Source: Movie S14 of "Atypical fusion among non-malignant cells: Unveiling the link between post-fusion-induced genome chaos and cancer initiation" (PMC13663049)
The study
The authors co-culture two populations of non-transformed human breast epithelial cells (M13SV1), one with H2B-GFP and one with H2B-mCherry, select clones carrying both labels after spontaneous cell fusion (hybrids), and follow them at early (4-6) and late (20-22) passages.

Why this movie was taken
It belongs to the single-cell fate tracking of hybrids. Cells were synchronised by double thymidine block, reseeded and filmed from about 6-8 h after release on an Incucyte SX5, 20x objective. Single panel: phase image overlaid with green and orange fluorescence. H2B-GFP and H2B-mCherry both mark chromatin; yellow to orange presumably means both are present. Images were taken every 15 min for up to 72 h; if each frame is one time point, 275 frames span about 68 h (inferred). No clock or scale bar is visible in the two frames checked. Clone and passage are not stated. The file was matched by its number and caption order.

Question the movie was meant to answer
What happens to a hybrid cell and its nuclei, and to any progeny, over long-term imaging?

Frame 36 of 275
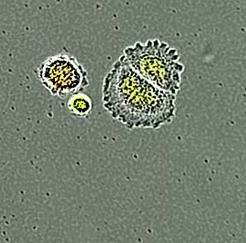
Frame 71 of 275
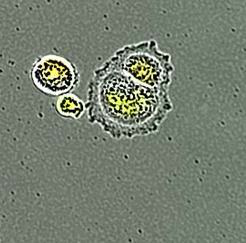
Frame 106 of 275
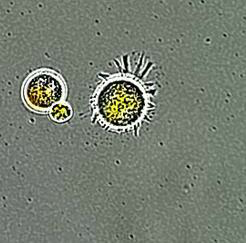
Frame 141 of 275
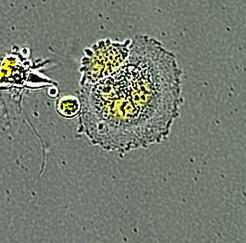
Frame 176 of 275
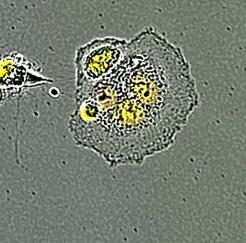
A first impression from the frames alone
A mitotic hybrid takes in its flat sister within about half an hour, possibly by reopening a link that never closed. Seen: at frame 102 the larger daughter is a sphere beside a still-flat, mCherry-rich sister; by frame 106 one sphere remains, with retraction fibres over the sister's former territory. The notes read this as fusion of two separate cells, partly because label balances had diverged and a shared cytoplasm should even them out. The same movie weakens that argument: from about frame 164 to 274, three nuclei in apparently one cytoplasm keep clearly different label balances. The sisters could therefore have stayed joined by an unabscised bridge or pore, with mitotic rounding and cortical tension reopening it. That is failed abscission, not new membrane fusion. Known: midbody bridges can persist and regress, and abscission is often delayed when chromatin lags. The deposited S5 caption already calls the event fusion, so the mechanism is the open part.

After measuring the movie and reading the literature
Dividing cell merges with its flat sister
In one filmed hybrid breast cell pair, about 21 hours after their birth, the larger daughter rounded up to divide and within 15-30 minutes became one outline with its still-flat sister; whether they fused anew or had never fully separated was not tested and cannot be told from the movie.

The mechanism is untested. No membrane, midbody or cytosolic-exchange marker exists in this movie, frames are 15 min apart, and the merger is one event (n=1).

What is seen: a hybrid cell divides at frames 18-21 into a large and a small daughter. They lie together for about 21 h, mostly divided by a near edge-to-edge phase line that is fainter in two of twelve averaged windows. At frame 102 the larger has rounded and the smaller is still flat. One interval later there is a single pear-shaped outline, orange at the sister's end, and at 104 one sphere. It divides near frame 117 into a large cell that ends with three nuclei and a small cell. No frames repeat.

What is inferred: the first reader was right that diverged label balance does not prove separate cytoplasm. The sisters reached 1.13 and 1.36, but nuclei later in one apparent cytoplasm reached 1.44, 1.70 and 2.06. This is one cell, and those nuclei may carry different transgene copies. Removing an argument against a bridge does not show a bridge.

For a retained link: both mergers I traced, here and in MOESM6, join daughters of one division, and two mitotic spheres touching other cells, of unknown kinship, did not merge. A confocal division in MOESM12 keeps a chromatin-beaded bridge to the end, duration unknown. Against it: the long boundary, no visible bridge, and MOESM6 daughters that look apart before joining. The exact geometry recurs in 0 of 4 independent movies. I give bridge opening 45%, new fusion 38%, engulfment 12%, a single folded cell 5%. These are judgements.

Engulfment is less likely because no inner outline is seen and labels blend. The later small cell mostly has the lowest red/green ratio, unlike the orange sister, but at frame 150 it had the highest of four clusters (1.248), so that test is weak. Volume did not discriminate.

The event is already in the source paper: the file is identical to S5, captioned as fusion of a mitotic with an interphase hybrid. Refusion is scored and called ambiguous, with Reed-Sternberg cells cited. Fig. 3, the relevant figure, could not be opened. In Hodgkin cells, bridge regression versus apparent fusion has been examined live. What remains is a mechanistic question about one pair, plus a deposit issue: one recording under two captions.

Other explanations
1. New membrane fusion of fully separated sisters, about 38%. For: long continuous boundary, S5 caption says fuse, MOESM6 daughters look apart before merging. Against: no fusion-specific evidence; a thin bridge is below resolution. Not excluded.
2. Engulfment (entosis), or sister hidden above or below the sphere, about 12%. For: a small cell appears at about frame 117 and could be the sister re-emerging; at frame 150 its cluster has the highest ratio of four (1.248). Against: no inner outline at 103-116, label zones blend, and from frame 157 the small cell has the lowest ratio of the intact cells (1.06-1.21) while the sister was 1.36. The ratio comparison across mitosis is weak because brightness alters it.
3. One binucleate cell with a surface fold, about 5%. Against: at 102 a sphere with its own halo beside a flat part with its own edge.
4. Both sisters entering mitosis almost together, then joining: a timing variant of 1 or the leading model; 15 min sampling cannot separate it.

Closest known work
Nearest opened: PMC4416800 (passages read). Hodgkin cells whose sisters stay joined by a thin bridge that regresses, 3.2% of 250 divisions; 0.8% only appear to fuse and later round separately. Same: sister re-fusion and the bridge-versus-fusion question. Left as possibly new: merger ~21 h later, when one sister enters mitosis, in an epithelial hybrid; n=1 and already deposited as S5.
PMC5432067 (passages read): restates incomplete cytokinesis and re-fusion of tethered sisters.
PMC3870723 (Rengstl 2013): could not be opened; known only through the two above.
PMC11090133 (search opening only): hepatocytes become binucleate by late cytokinetic regression.
PMC6702736, PMC5823655 (search openings only): delayed abscission in detached fibroblasts, some becoming binucleate.

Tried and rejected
Volume before and after merger: z unknown, uninformative. Footprint areas: fused with neighbours and fibres, unused. Label divergence as proof of separate cytoplasm: not safe, given the three-nuclei cell (n=1). MOESM7 as a repeat: same file. Boundary averaging for a bridge: none seen, no positive control, so not evidence of absence. My first report said the small cell always had the lowest ratio; frame 150 contradicts this and is now reported.

